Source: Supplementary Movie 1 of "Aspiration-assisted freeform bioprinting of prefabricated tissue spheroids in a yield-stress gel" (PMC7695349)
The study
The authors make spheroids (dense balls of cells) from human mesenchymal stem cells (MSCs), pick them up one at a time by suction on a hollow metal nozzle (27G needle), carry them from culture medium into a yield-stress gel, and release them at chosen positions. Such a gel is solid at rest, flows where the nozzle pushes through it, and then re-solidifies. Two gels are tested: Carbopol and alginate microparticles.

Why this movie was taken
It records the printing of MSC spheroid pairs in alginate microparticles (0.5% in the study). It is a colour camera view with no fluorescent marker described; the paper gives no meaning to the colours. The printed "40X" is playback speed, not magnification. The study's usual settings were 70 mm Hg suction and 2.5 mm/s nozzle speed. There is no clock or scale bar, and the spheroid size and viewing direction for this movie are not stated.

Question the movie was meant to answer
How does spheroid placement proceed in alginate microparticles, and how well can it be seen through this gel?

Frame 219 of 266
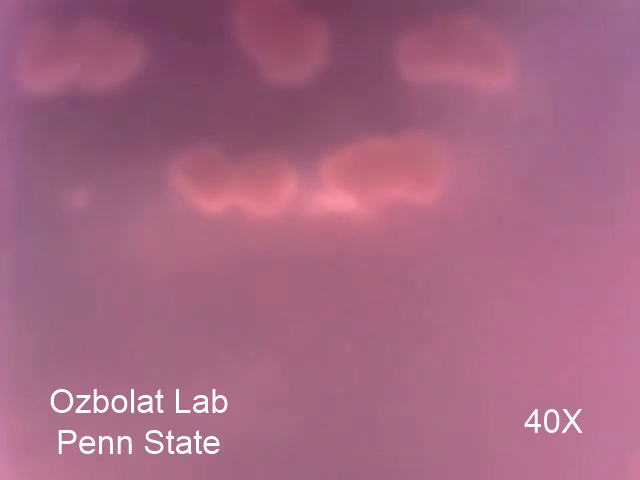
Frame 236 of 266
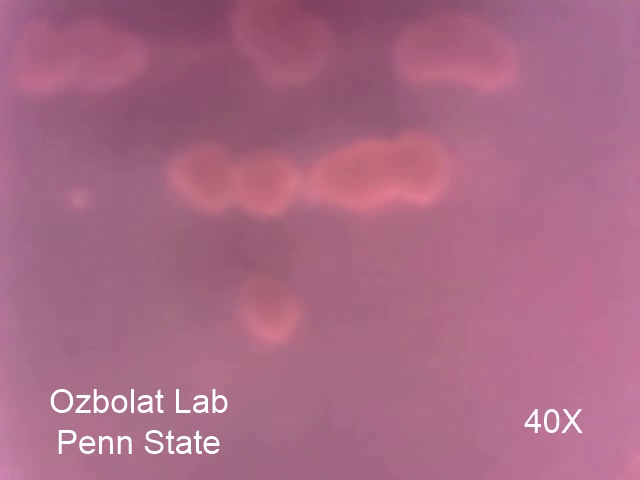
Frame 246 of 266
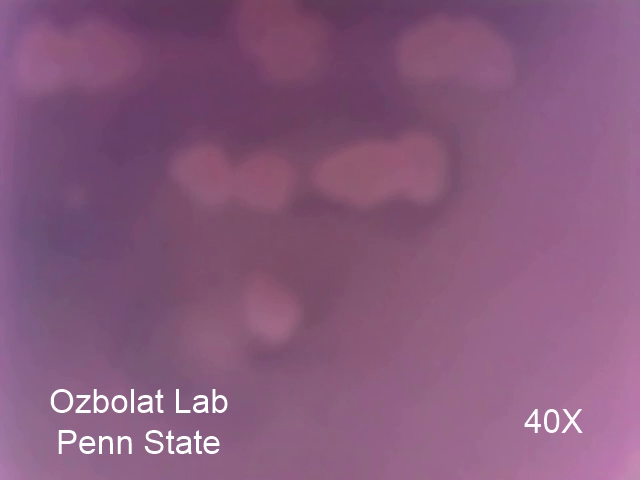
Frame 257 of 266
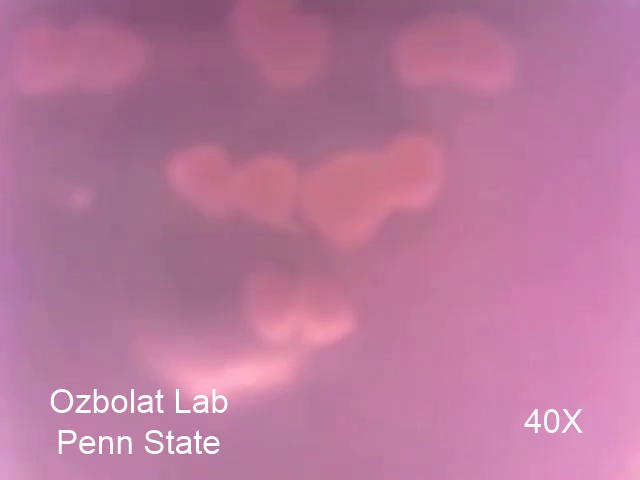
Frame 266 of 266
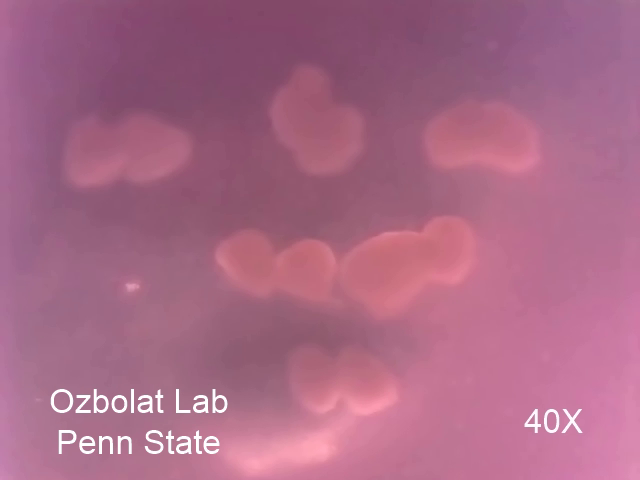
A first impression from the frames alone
A placed spheroid is displaced twice by deliveries made about one row away, and each time moves toward the work site. In the frames, the ninth spheroid's inner end drops and closes on the eighth when the eleventh is delivered (about 231–235). Its lower side then swings toward the sixth pair as the twelfth is pushed in (about 250–257), while the tenth largely keeps its place. Neither change reverses. Yield-stress gels are known to flow only where stress exceeds yield, so placement should be local. My inference is that grains dragged by the nozzle carried tissue along at a distance. The direction, toward the work site and not away from it, suggests drag or a soft path more than simple outward displacement. If so, printing order and spacing limit accuracy.

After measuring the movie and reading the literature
Printing one tissue ball drags an earlier neighbour
In one print, one already placed ball of cells shifted toward the nozzle during each of the two deliveries made a row below it and did not return, but four earlier deliveries beside another row caused no such shift.

What cannot be tested comes first. The gel was not tracked, depth is unseen, and neither suction nor row spacing was varied. The cause of the shift is therefore inferred.

What is seen is narrow. In one print, the ninth spheroid moved in 2 of 2 third-row deliveries. Camera colour changes move apparent edges, so I compared like-lit frames. During the twelfth delivery its lower edge dropped about 30-45 px and its outline area grew 26%, so it turned or deformed as well as moved. The eighth dropped about 7 px. Fixed objects moved 2 px or less per axis, and rest intervals gave 0-1 px. The new shape lasts into the sharper final view. During the eleventh delivery the ninth's inner edge moved left in red, blue and purple light. Its downward shift appears in purple and grey only; in red and blue the edge reads upward, where a bright streak confuses it, and whole-object matching disagrees between lights. That part is weaker.

The strongest counter-evidence is in the same movie. Four second-row deliveries, some equally close to first-row pairs, moved none of them more than 5 px per axis; two nudged the second pair slightly away. The effect is thus 2 of 6 deliveries, on one spheroid. It is not a rule about distance or direction.

The reader's idea, gel dragged by the nozzle, remains the likeliest single cause at about 50%. The ninth moves while the nozzle is present and sliding left, mainly before it leaves. But the eighth, nearer the nozzle in the first event, barely moved. A weak or unhealed path, a gel strand or unseen shaft contact could make the ninth special; leaking suction is possible. Optical flow supports movement of the ninth and eighth, but erred by 16 px at one still point and by up to 7 px at rest, so I claim no graded field. The other three movies offer no test.

The source paper reports placement accuracy, not later movement, and cites this movie for transparency. I viewed Figs 1, 2 and Supp. Fig. 11; Figs 3-7 were not opened. The nearest opened paper, Daly and colleagues, mapped gel motion around a moving spheroid, attributed 8-15% drift to the moving pipette and warned about earlier spheroids. A review describes nozzles deforming earlier ink. What remains new is one older spheroid shifted during two deliveries a row away, at a distance that may be near 1.1-1.3 mm if the dark dot is the bore. This is a real but small case of a known problem; beads in the gel and a side camera would settle its cause.

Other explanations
Soft or unhealed path, gel strand, or unseen shaft contact between the ninth and row 3, 28%. For: only row 2, mainly the ninth, responds; a band lies below row 2; row 1 did not respond at similar distances. Against: contact with a shaft moving left should not by itself pull the ninth down. Not testable without a side view; may act together with drag.
Suction leak drawing gel inward, 12%. For: direction in event 2. Against: event 1 leaves the nearer eighth in place. Pressure is not recorded.
Cavity refilling on withdrawal, 5%. Against: the main shift precedes withdrawal. But flow over frames 254-256 is not zero: one ninth point moves (-13,-9), mostly away from the nozzle.
Lighting, focus or camera artefact, 3% for event 2, perhaps 15% for the downward part of event 1, where lights disagree. Against: fixed objects stay put in matched light and the lobe persists in the sharp final view.
Spontaneous fusion or relaxation, 2%. Against: rest intervals are static.

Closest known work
Nearest, opened by passages: PMC7854667, Daly et al. 2021. MSC spheroids are placed by aspiration in self-healing guest-host gel. Particle tracking shows limited gel motion beyond about 200 um; drift of about 8-15% of diameter is attributed to the moving micropipette; positions of earlier spheroids must be considered. Same: the moving pipette displaces gel and deposited spheroids. Differs and left as new: an older spheroid, not the one just placed, shifting during two later deliveries a row away in alginate microparticles.
PMC11216718 (review, opened by passages): nozzle motion above yield stress deforms earlier ink, and pressure disturbance can make adjacent fibres coalesce. Same principle, for extruded fibres.
PMC7695349 (source, opened): accuracy only.
PMC12516477 (not opened, abstract only): spheroid bioinks in agarose fluid gels.

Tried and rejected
Cross-light comparisons: edges jump with no delivery (x=345 lower edge 212 to 236 between frames 219 and 220), rejected. Random-walker areas missed the visible lobe, rejected. Optical flow for deliveries 7-9 is corrupted by tissue newly appearing beside the nozzle; flow at the tenth and seventh is within noise, so the earlier claim of a graded, distance-dependent field is withdrawn. A simple sink at the nozzle fails for event 1 (nearer eighth barely moves). A general inward pull at each delivery fails (0 of 4 for second-row deliveries; two small shifts away). Half-contrast outlines after event 1 partly merge with the eighth, so their left limit and area are not used for that event.

